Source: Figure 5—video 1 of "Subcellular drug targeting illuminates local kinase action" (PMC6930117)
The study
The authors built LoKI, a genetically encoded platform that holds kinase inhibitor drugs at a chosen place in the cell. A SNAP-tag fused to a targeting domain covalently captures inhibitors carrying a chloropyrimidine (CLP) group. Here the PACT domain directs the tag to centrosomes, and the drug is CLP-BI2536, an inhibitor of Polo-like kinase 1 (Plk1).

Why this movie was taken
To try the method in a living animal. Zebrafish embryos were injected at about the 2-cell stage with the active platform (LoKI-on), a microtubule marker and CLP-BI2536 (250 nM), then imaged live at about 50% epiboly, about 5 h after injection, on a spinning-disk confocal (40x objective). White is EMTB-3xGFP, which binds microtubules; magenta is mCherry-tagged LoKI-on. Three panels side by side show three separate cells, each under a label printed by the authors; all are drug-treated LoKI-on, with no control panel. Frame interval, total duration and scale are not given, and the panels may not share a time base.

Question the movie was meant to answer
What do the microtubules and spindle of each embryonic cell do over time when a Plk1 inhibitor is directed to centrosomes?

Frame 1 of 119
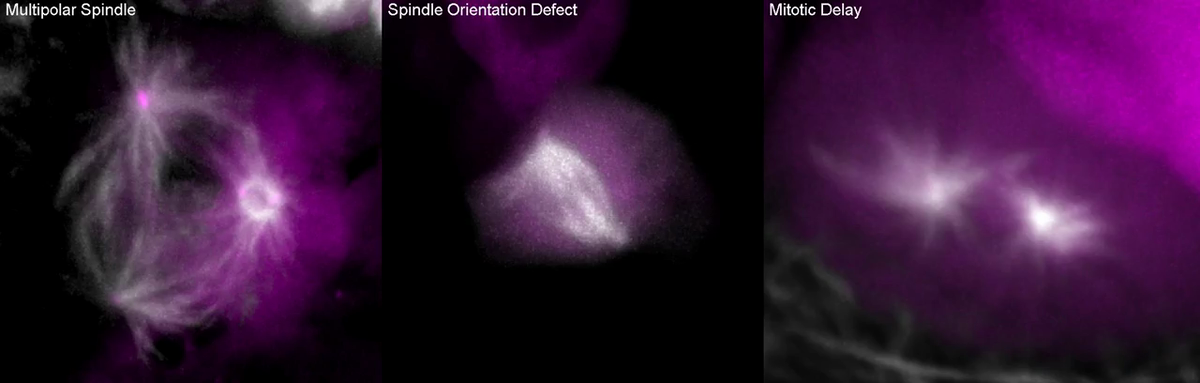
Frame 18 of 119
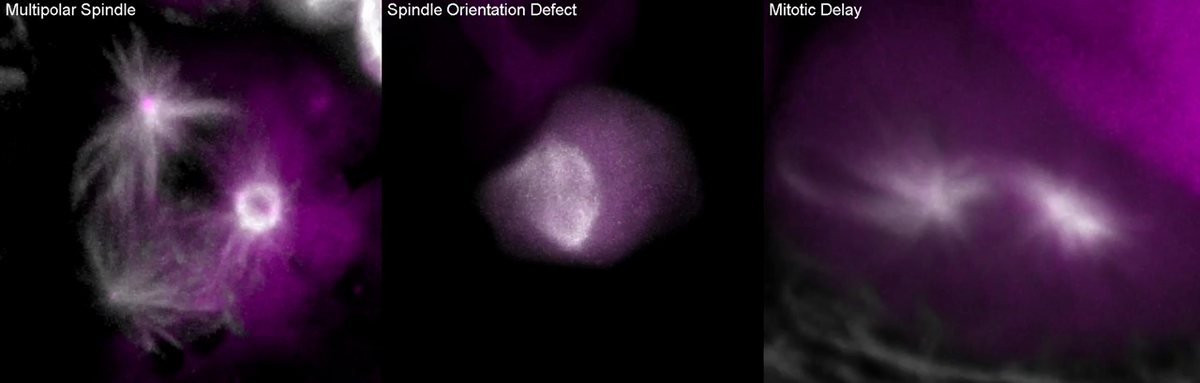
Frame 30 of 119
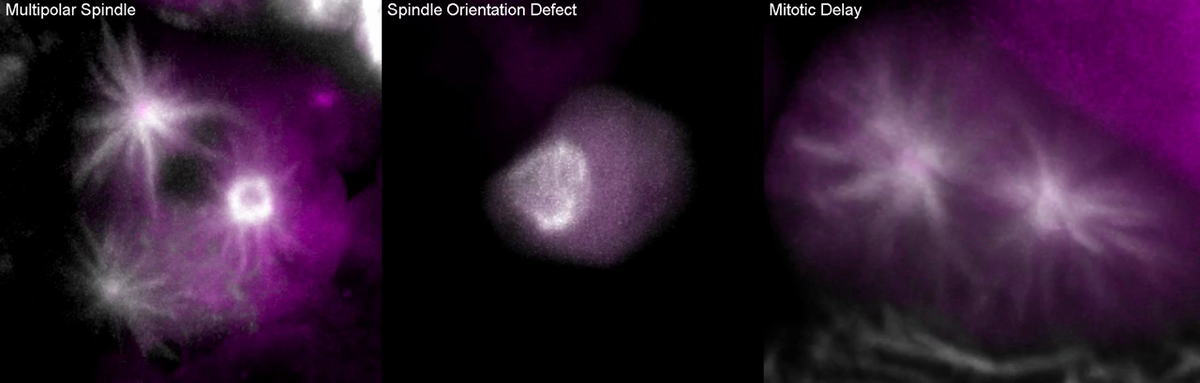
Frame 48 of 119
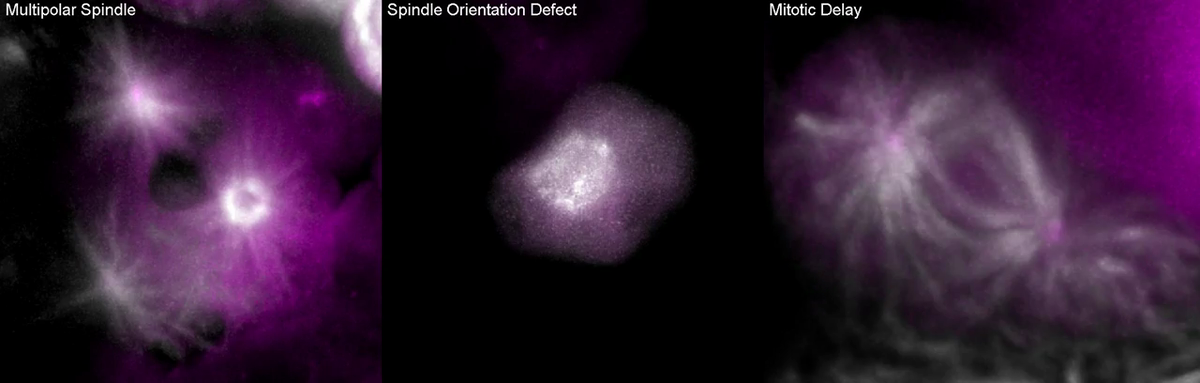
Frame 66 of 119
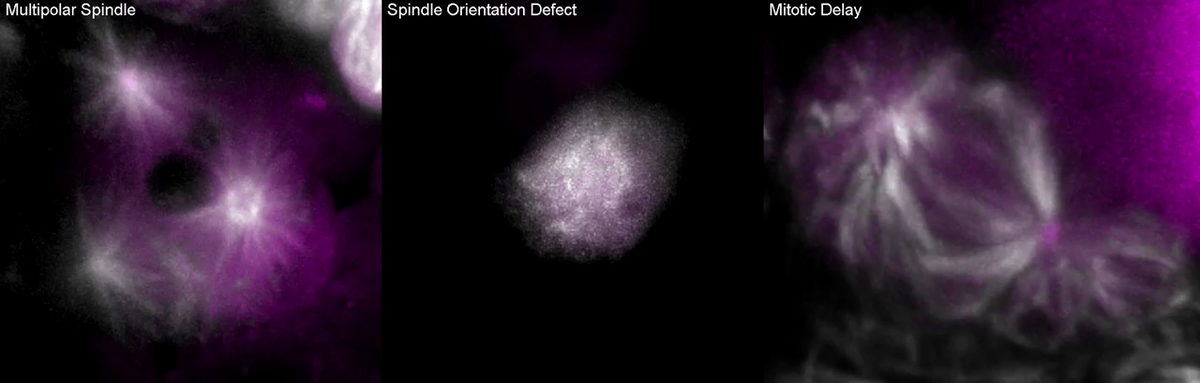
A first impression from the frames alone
A spindle pole persists as a hollow EMTB ring of nearly constant size, then becomes a filled aster between two imaged time points. Seen: from frame 1 to about frame 62 EMTB-marked microtubules form a closed ring around an EMTB-poor core, with fibres leaving its outer face. At frame 66 the ring is dimmer, smaller and partly filled, and by frame 72 it is a solid aster. Known: a mature centrosome nucleates microtubules from a compact pericentriolar cloud, so a stable open core is unusual. Inference: microtubules may be nucleated or anchored on a shell of pericentriolar material, or around separated centrioles, which then collapses; weak centrosomal Plk1 activity could leave the material poorly compacted. An optical section above or below a cone-shaped pole could also look like a ring, and the second cell's final ring shows how similar that can look.

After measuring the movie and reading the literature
One spindle pole looks like a hollow ring
In one drug-treated fish embryo cell, one of three spindle poles shows microtubules as a hollow ring about 5 µm wide in eleven successive images and later as a filled star, but without depth images, DNA label or an untreated embryo we cannot say whether the pole itself changed or only the slice being viewed.

What is missing comes first: there is no z-stack, centriole or DNA marker, nor an undrugged embryo at this magnification. The cause of the ring, and any link to Plk1, is untested.

What is seen is clear but small in number: one pole of three, in one cell. Two asters are ordinary stars; the third is a closed EMTB ring with fibres leaving its outer face. The panel holds only 20 real images, each repeated, about one minute apart if matched by eye to Fig. 5C. In 11 of 11 real images to frame 60 the centre is 18-41% dimmer than the rim, with a peak radius of 14-18 pixels, a crest diameter of roughly 4-5 µm. The other two poles, scored alike, are not hollow. The hole is deepest where no green pixel is saturated. At frame 66 the ring is smaller and shallower; at frame 72 it is filled.

The first reader missed two magenta spots on opposite sides of the ring in the first four images. They suggest two separated centrosomes or centrioles sharing a shell. The evidence is modest: their local contrast is 10-27 against noise of about 5, while the top pole's spot reaches 53-73, and the surrounding cytoplasm is also magenta. Two centrosomes beside a small nucleus would look similar; normal daughter cells in Fig. 5C show small dark holes in microtubules beside a SNAP focus. The ring's core, however, keeps much EMTB.

Whether the ring truly closed is open. The step to frame 72 is the panel's largest change, overall green rises from 27 to 34 and a neighbouring bright cell spreads across it, so the slice may have moved. But the other two asters correlate at 0.974 and 0.979 across that step and their sharpness is unchanged, which speaks against a simple focus jump. A slice-only ring remains possible.

An open centre is not as unusual as the first reader supposed. Peri-centrosomal microtubules in C. elegans embryos often appear as rings, and similar short-microtubule accumulations are cited in medaka, Drosophila and sea urchin. The dip here looks deeper than the worm's 10-15%, but display scaling limits the comparison.

The paper prints the ring in Fig. 5C without comment in the passages read, and stops before it fills. Two U2OS spindle movies show no such ring, but are not controls for this embryo. This is best treated as one zebrafish example of a known kind.

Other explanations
1. OPTICAL SECTION ONLY (about 28%): slice above or below a cone of fibres. For: single plane or unstated projection; radius shrinks 18 to 12.5 px before the centre fills; drift evidence above. Against: near-constant ring for 11 images; PACT spots near the rim; other asters unchanged at the filling step. Needs z; cannot be excluded.

2. MICROTUBULE CAGE AROUND A SMALL NUCLEUS, MICRONUCLEUS OR VESICLE with two centrosomes beside it (about 22%). For: opposed centrosomes on a nucleus are a usual layout (established knowledge); Fig. 5C bipolar cell at 4-6 min shows small dark holes in microtubules beside SNAP. Against: the core keeps much EMTB (59-82% of rim) and its magenta excess (42-60) is above that of the perpendicular rim sectors (25-41), unlike the nearly black void; fibres radiate from the rim. Out-of-focus light could also fill the core. Needs DNA.

3. SATURATION, COMPRESSION OR DISPLAY ARTEFACT (about 3%): hole deepest in unsaturated frames and present in the printed figure.

Something else: about 2%.

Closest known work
Nearest opened: PMC13380966 (opened in parts). C. elegans peri-centrosomal microtubules 'often appear as a ring due to the exclusion of microtubules from the center of the centrosome' (citing Strome 2001), dip 10-15%; similar short-microtubule accumulations cited in medaka, Drosophila and sea urchin embryos. Same: microtubule ring with an open centre at an embryonic pole. Left as new: one zebrafish example in a multipolar, inhibitor-treated cell, with a deeper displayed dip (18-41%), weak paired PACT spots and a later filled aster.

PMC5829501 (opened in parts): pericentriolar material expands and is torn at mitotic exit in C. elegans; no hollow microtubule pole in passages read.

PMC8933627 (opened in parts): zebrafish centrosomes at 50% epiboly; no ring pole in passages read.

PMC6389942 and PMC4583256, abstracts only: disturbed pericentriolar material and premature centriole separation in cells. PMC10834446, medaka spindle: not opened, citation in a check.

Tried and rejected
First centring locked on the bright rim and gave core/peak near 1; replaced by a ring-seeking fit, which returns about 1 on the later solid aster. Small-scale magenta peak finding was unstable and gave weak spots; sector maxima and azimuth profiles are more consistent but partly follow the cytoplasmic shoulder. Magenta tracking after frame 24 abandoned (saturation). Focus gauges: void diameter (42-56 px) inconclusive; fibre sharpness and aster correlation gave no sign of a focus jump at frame 72, against the section-change reading. Ten searches found no paper on hollow poles in zebrafish or under Plk1 inhibition; the search sees titles and abstracts only, so this is weak evidence.

